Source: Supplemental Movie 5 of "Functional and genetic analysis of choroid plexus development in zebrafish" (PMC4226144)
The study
The authors made an enhancer trap zebrafish line, Et(cp:EGFP)sj2, with EGFP in the choroid plexus epithelium, and used it in an ENU mutagenesis screen for genes needed by this tissue.

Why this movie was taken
To follow the choroid plexus live in larvae of one recessive mutant line from the screen, cp79.6, for comparison with wild type. Green is EGFP in choroid plexus epithelial cells; the line labels the diencephalic (third ventricle, more anterior) and myelencephalic (fourth ventricle, hindbrain) choroid plexus. Single panel, dorsal view of the head, 20x confocal, z-stacks (4 µm steps) combined into one image. Stated timing: from 54 h post-fertilization, every 30 min for 48 h. No scale bar or clock is given.

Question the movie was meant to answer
How do the number, position, brightness and arrangement of EGFP-positive cells change over time in this mutant, if at all?

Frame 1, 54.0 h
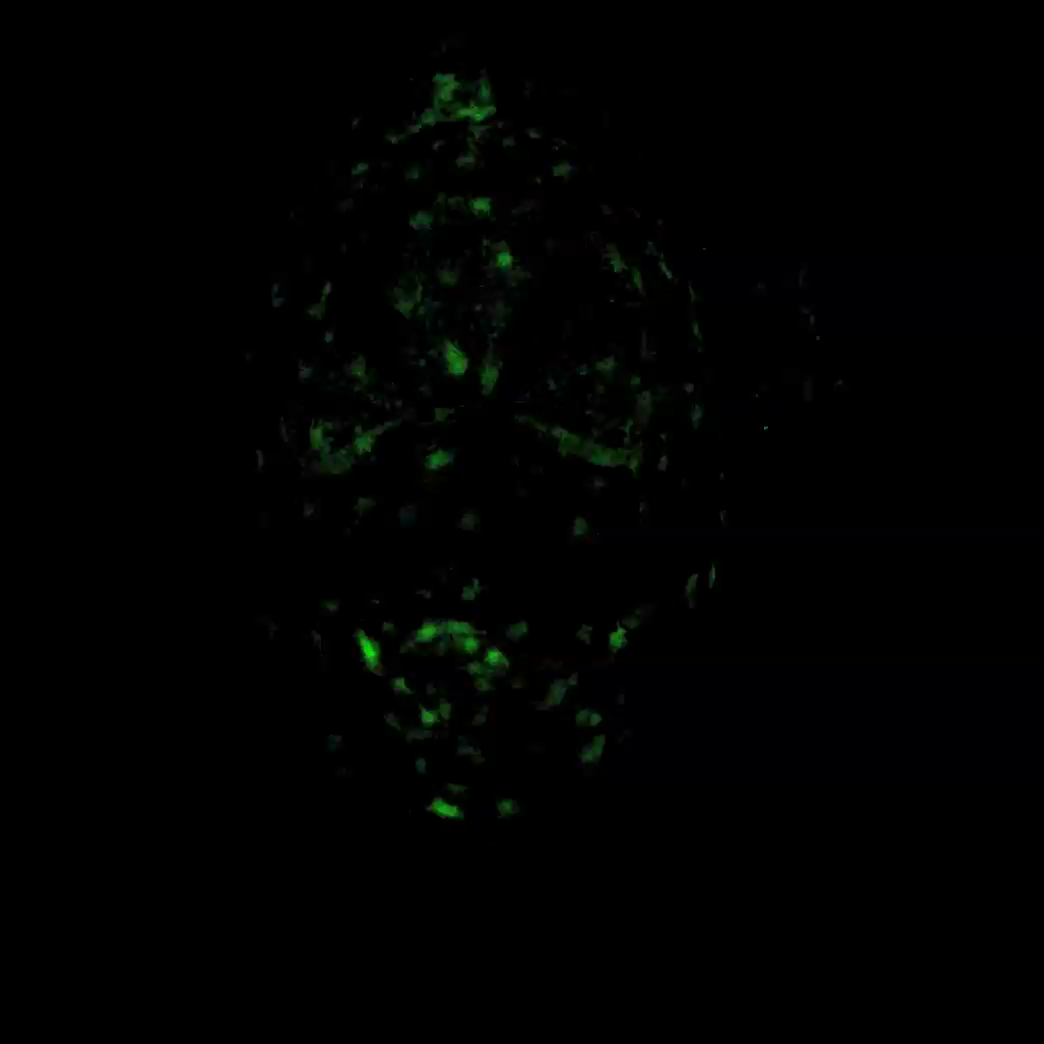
The choroid plexus is a secretory epithelium in the thin roof of the brain ventricles. Its cells, joined by tight junctions and closely associated with blood vessels, move ions and water into the ventricle to make cerebrospinal fluid and form a blood-CSF barrier. In another zebrafish reporter line, hindbrain plexus cells first appear spread across the fourth-ventricle roof at about 2.5 days and gather at the midline by about 4 days (PMC2528000). This movie asks whether cells in the mutant, if this is cp79.6, complete that gathering and keep the enhancer-trap EGFP on.

At 54 h the presumed hindbrain population is still dispersed. A short arc of touching EGFP-positive cells lies near the midline, probably the start of a plexus sheet, while separate bright cells lie to both sides and behind it. Brightness differs widely between cells, so reporter activity probably does too, although cell depth also contributes. Farther forward, EGFP marks a ring-like anterior cluster, midline cells and paired oblique bands. In another larva of this line, the diencephalic plexus forms just ahead of such a ring, so the ring is probably the pineal region and the diencephalic plexus is barely labelled yet. The bands and scattered cells may be other tissue, including skin, flattened into the same projection. A single time point cannot separate normal immaturity from a mutant defect.

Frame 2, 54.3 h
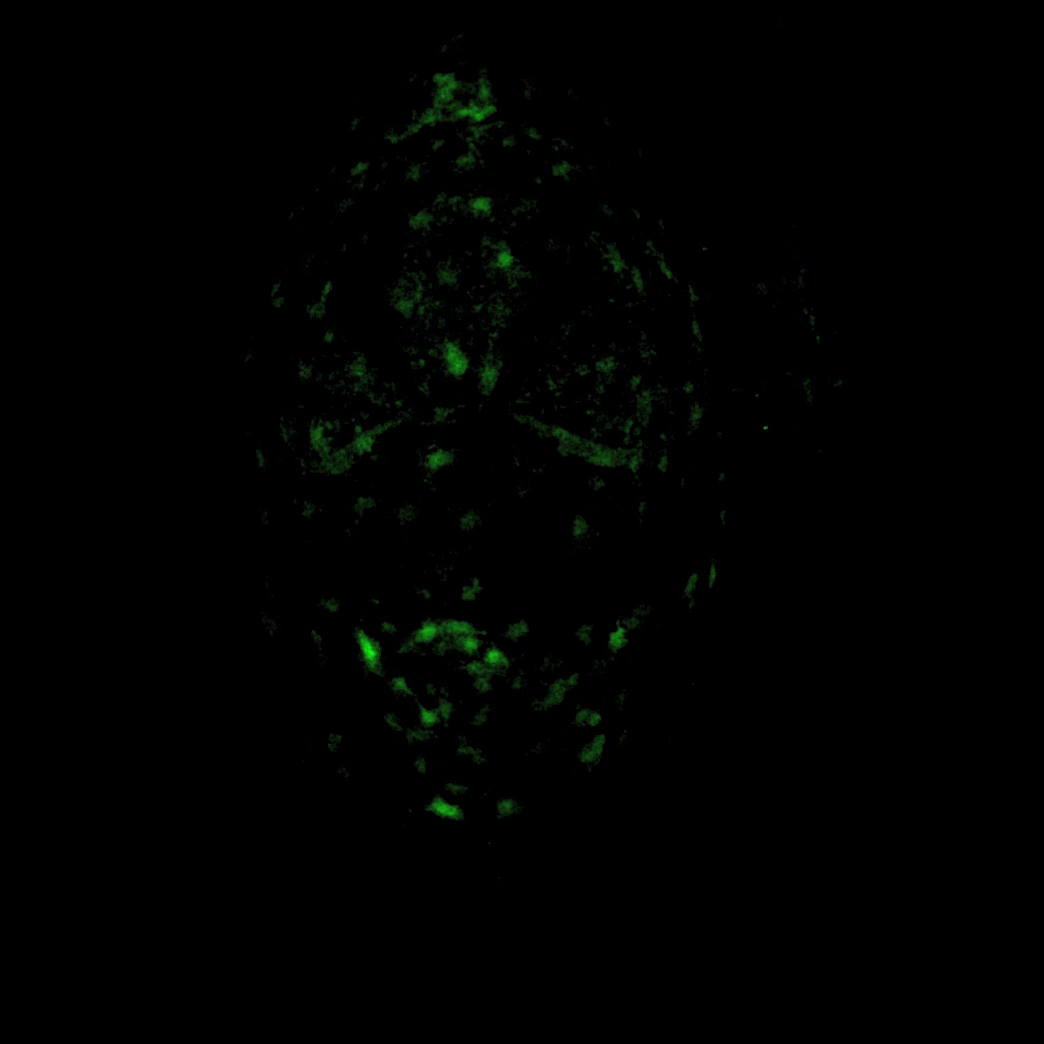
The EGFP-positive cells do not move, divide or change reporter level, because this frame almost certainly shows the same stack as the first. Every cell keeps its place with no measurable drift, so this stillness says nothing about the speed of gathering in the mutant.

The sharper frame does show cell shape better. Behind the arc, two separated cells are joined by a thin EGFP-filled strand, and the bright cell on the far flank has a short, pointed extension. These are cell processes hidden by blur before, rather than new growth. They could be exploratory protrusions or a remaining contact between neighbours, and only later displacement of these cells would suggest that they serve migration.

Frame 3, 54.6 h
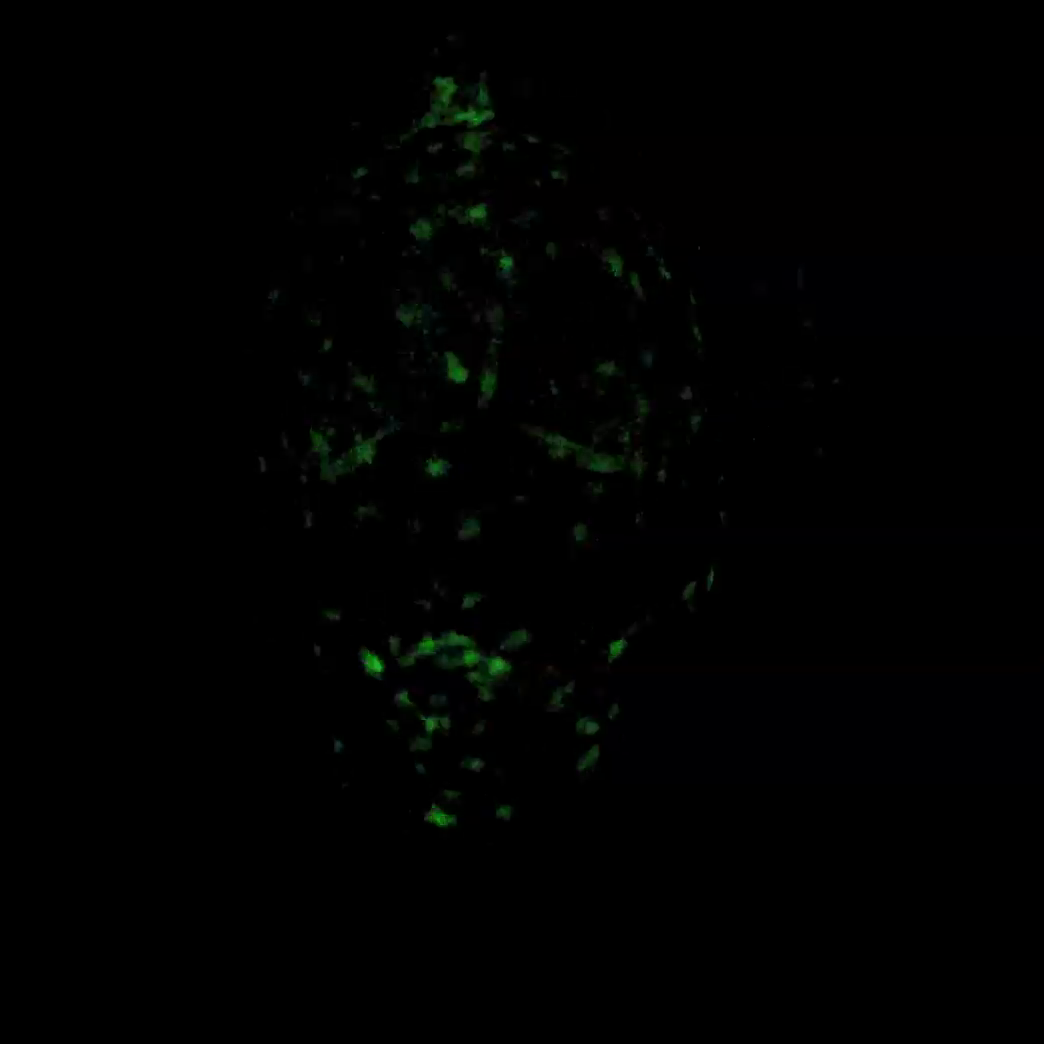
The choroid plexus cells have kept their arrangement through what now looks like a separate stack, so over this short interval the hindbrain population shows no clear gathering at the midline. The arc's main cells remain together, and the flank and rear cells keep their neighbours. Nearly all EGFP-positive cells shift slightly backward together, the forward groups less than the hindbrain, which fits a small tilt or settling of the head better than cell migration. Any inward step by the left flank cell is no larger than this uneven drift.

The thin strand behind the arc still joins its two cells, faintly. Its persistence makes a real cell process or contact more likely, though it does not show traction between them. The flank cell's pointed extension is no longer clear, but this dim, heavily compressed frame cannot distinguish retraction from lost detail, or reporter loss from lower recorded brightness. A mutant defect cannot be inferred yet, because normal gathering takes far longer.

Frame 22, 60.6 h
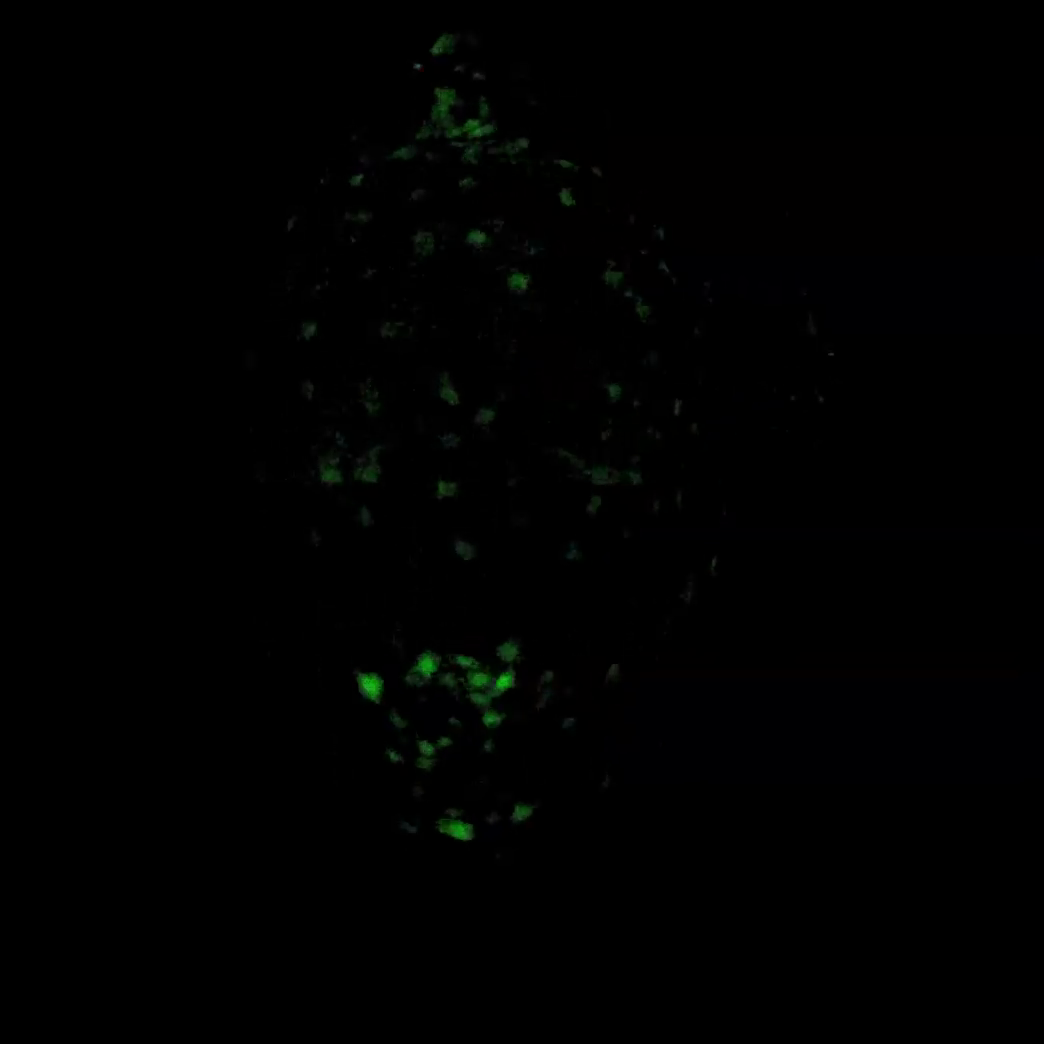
The hindbrain EGFP-positive cells are changing shape and reporter level before any clear gathering. Gradually, the thin arc resolves into several compact, brighter cells, and the left flank cell becomes larger and rounder. A cell beside the arc's right arm also rounds up and now lies closer to it. These changes could reflect epithelial packing with continued enhancer-trap activity.

The far-right hindbrain cells and the forward oblique bands fade largely in place, much of it by about 56 h, so the reporter pattern becomes more restricted without those cells visibly joining the arc. From about 57 h a new midline group lights up just ahead of the anterior ring, probably the first diencephalic plexus cells. Opposite changes within one frame argue against a simple change in exposure. EGFP usually persists for many hours, so promoter shut-off alone probably would not act this fast; tilt, depth or cell loss may contribute.

The arc and flank cell drift backward about twice as far as the rear midline cell, and its right neighbour hardly moves, which tilt could produce as well as shortening. The flank cell gains no ground on the arc. The rear pair linked by the strand stays about equally spaced, giving no evidence of traction. In the study's wild-type larva at this stage the plexus is also loose, but already a denser midline wedge.

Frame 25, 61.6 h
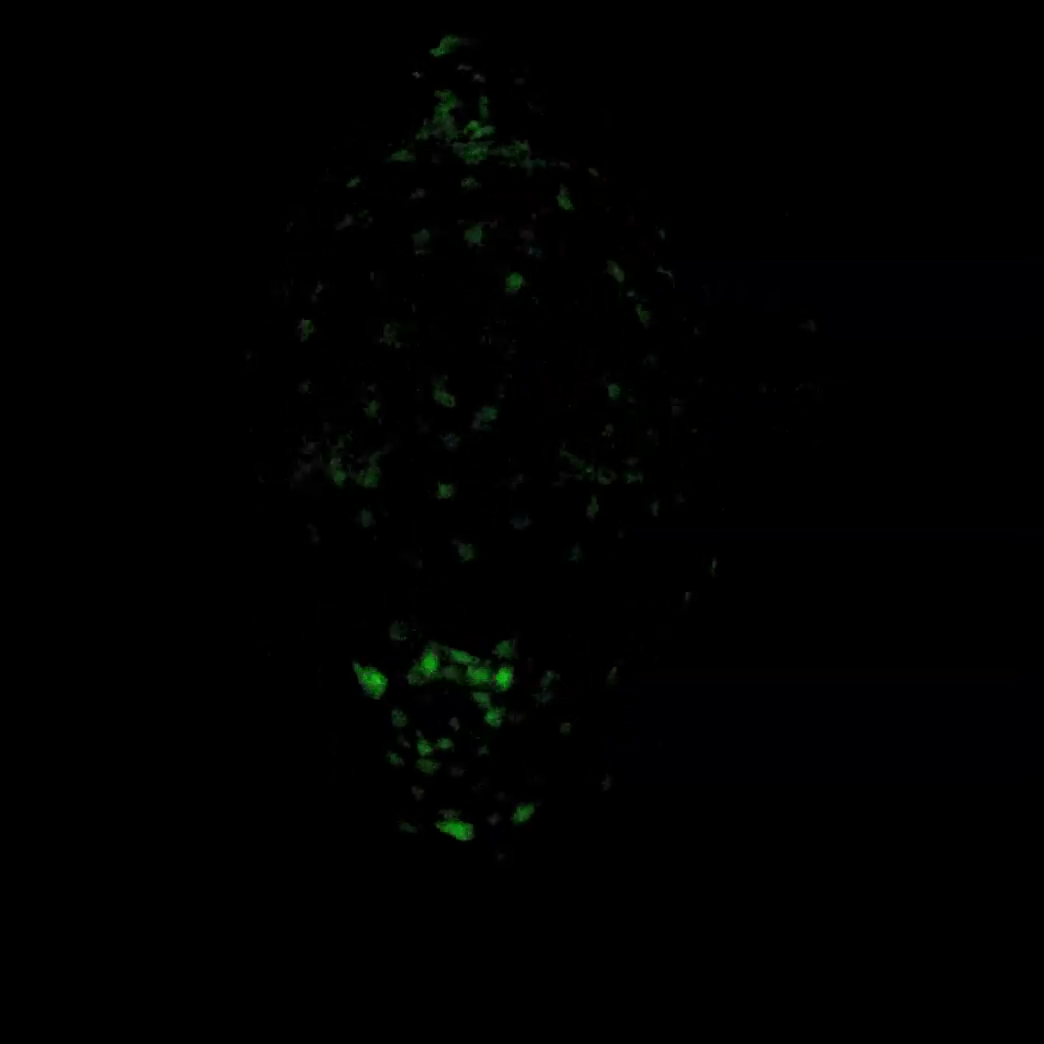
The presumed hindbrain plexus cells tighten their contacts within the arc while the cluster as a whole stays in place. Dim gaps between the arc's two arms fill with EGFP-positive cell bodies or processes, and the cell at its front edge elongates until it almost bridges to the left arm. The main cells keep nearly the same spacing, so local spreading and adhesion, probably an early step in making a continuous epithelium, explain this better than inward migration. Overlap in depth could produce similar apparent contacts.

The left flank cell changes from rounded to teardrop-shaped, but its pointed end faces outward and forward, away from the arc, and its body gets no closer. The point could be a trailing process or a lateral attachment rather than a leading protrusion. Just ahead of the arc's left side, a faint cell becomes visible over two successive changes, through rising reporter level or movement into the imaged depth. Elsewhere the pattern is largely stable, and large-scale gathering is still not evident.

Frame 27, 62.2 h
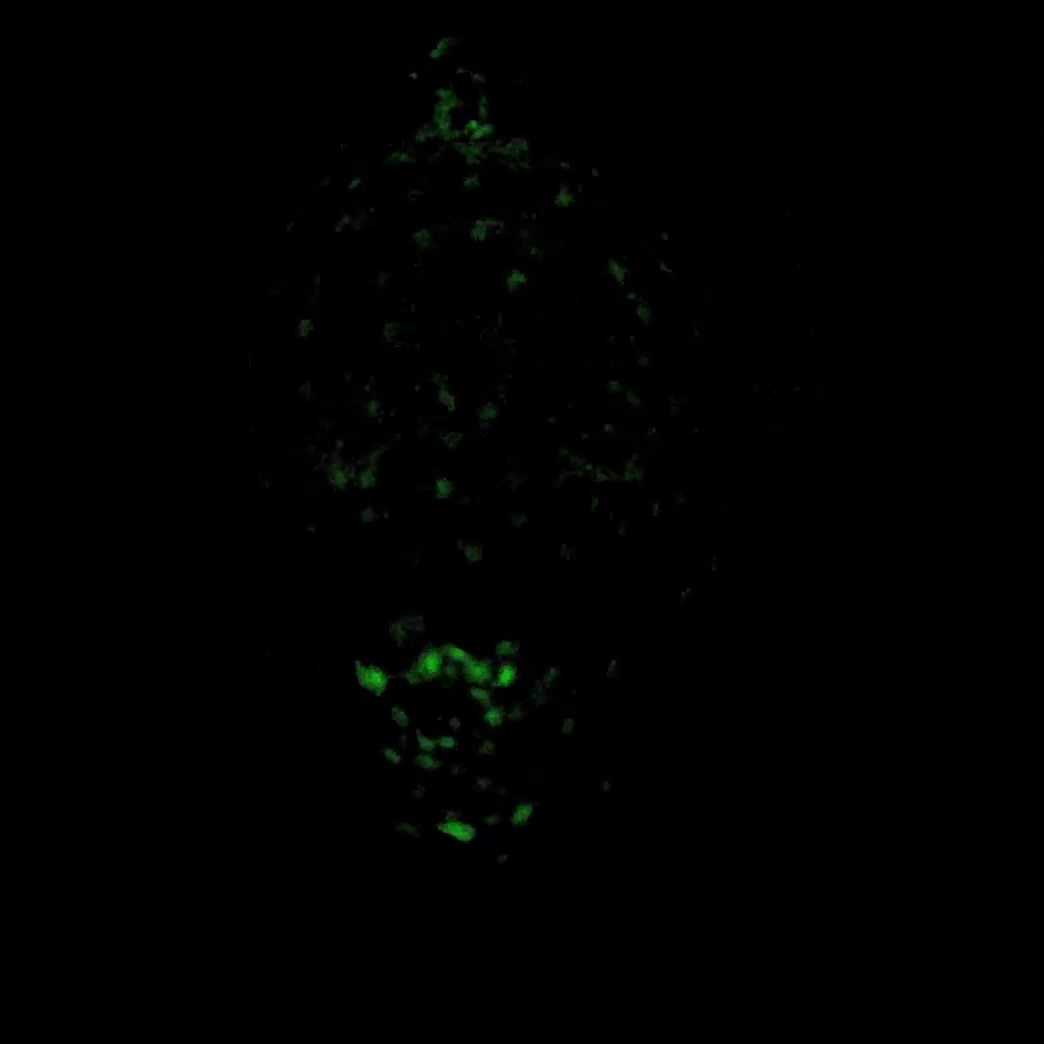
The presumed hindbrain plexus cells join into a more continuous arch by rearranging locally, without drawing the wider population inward. The elongated cell at the arc's front edge, which had almost reached the left arm, now merges with it and with the cell behind it to the right. The bright cell at the right end shows the opposite change: a narrow dark gap now separates it from the neighbour it touched. Contacts are therefore probably being exchanged as the epithelium forms, although a slight tilt could alter overlaps in depth.

A faint strand now appears in the gap between the left flank cell and the arc. If real, it is probably a thin cell process or contact, so the flank cell may have an inward-facing connection as well as its persistent outward point. Their spacing has not shortened, so there is no evidence of pulling. The pattern elsewhere largely holds, and a gathering defect in the mutant still cannot be judged.

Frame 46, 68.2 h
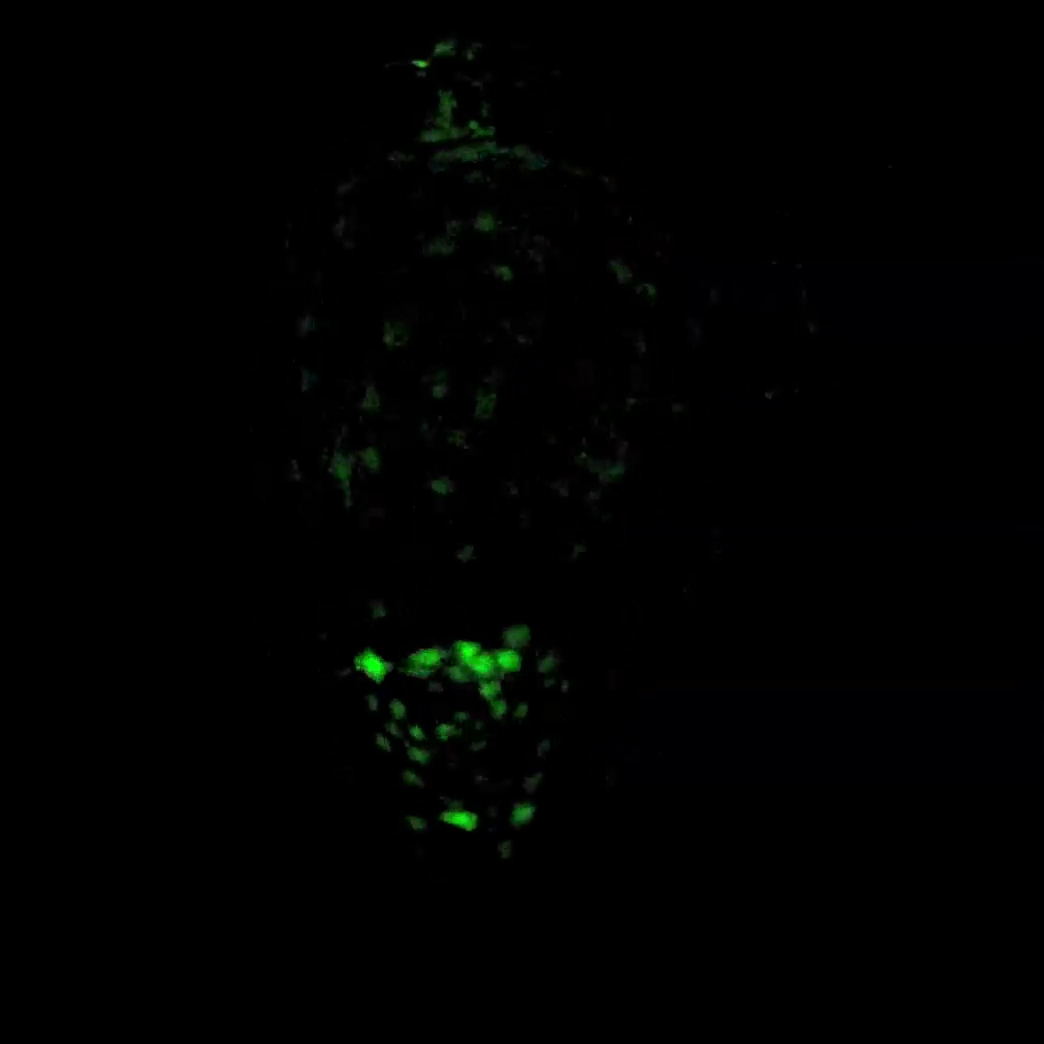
The presumed hindbrain plexus cells are compacting unevenly, mainly in the right half of the arch. Its front-edge cell gradually shortens and rounds up, and by about 66 h the right-end cell has closed the gap seen earlier, so that separation was temporary. These cells now form a tight clump, while the left-arm cell pulls out of line with it, leaving a dimmer junction. This probably reflects exchange and tightening of cell contacts. The trailing right arm briefly looks like one continuous column, then resolves into separate cells again, so lasting fusion of its contacts is not shown.

Compaction still does not recruit the bright flank cell: it keeps a short inward process, but its distance from the arch barely changes. Behind the arch, small EGFP-positive cells become clearer on both sides, forming a V that tapers backward, probably following the fourth-ventricle roof. Summed hindbrain EGFP rises by about two-thirds, so rising reporter level or a change in depth explains this better than mass migration. At the same stage the study's wild-type larva already has a connected midline wedge, so this one looks slower, although one control cannot make that a mutant effect.

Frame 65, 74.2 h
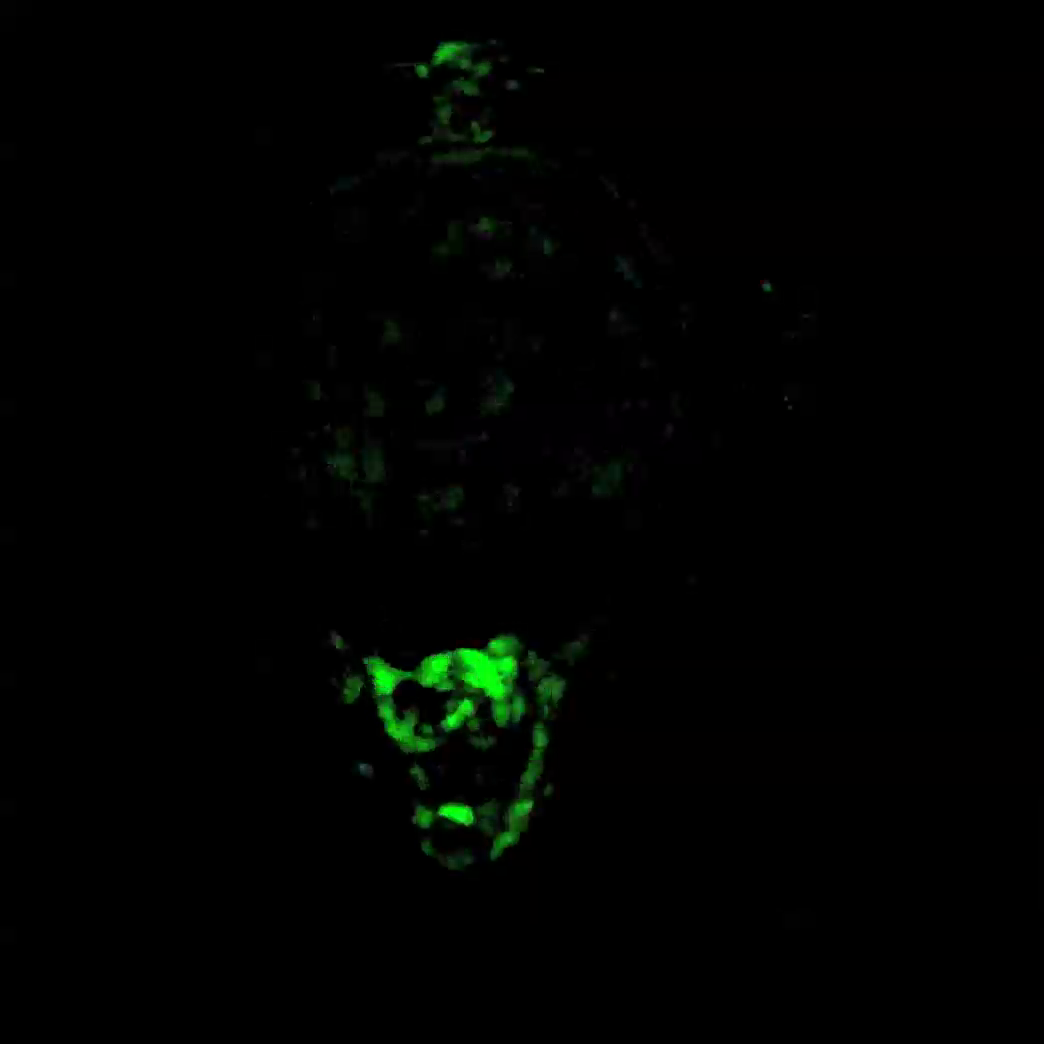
The presumed hindbrain plexus is changing from separate cells into connected epithelial strips, mostly by linking up in place. The flank cell, until now outside the arch, becomes joined to it by about 73 h through a bridge that thickens while the two bodies hardly approach. This supports the earlier inward strand as a real contact. The small cells behind it brighten and merge into a curved band, fastest after about 70 h, enclosing an EGFP-poor gap. EGFP-positive area about doubles. The right limb of the V also becomes nearly continuous, probably as cells spread and adhere along the ventricle roof, though rising EGFP could reveal contacts already present.

Compaction is mainly local: the right-hand clump thickens, and several small midline cells coalesce into a rod near it. The limbs stay far apart, but after about 71 h the left part of the arch settles back and the rear midline cell edges forward, closing roughly a tenth of the distance between them, so front-to-back shortening may be starting; tilt could contribute.

The midline group ahead of the anterior ring, probably the diencephalic plexus, doubles in signal within one step at about 71.5 h while the ring dims, so a change in tilt or depth probably adds to any reporter rise. Scattered midbrain cells fade further. The mutant, if this is cp79.6, retains reporter activity and contact formation. By this stage the study's wild-type plexus is already mostly one compact patch.

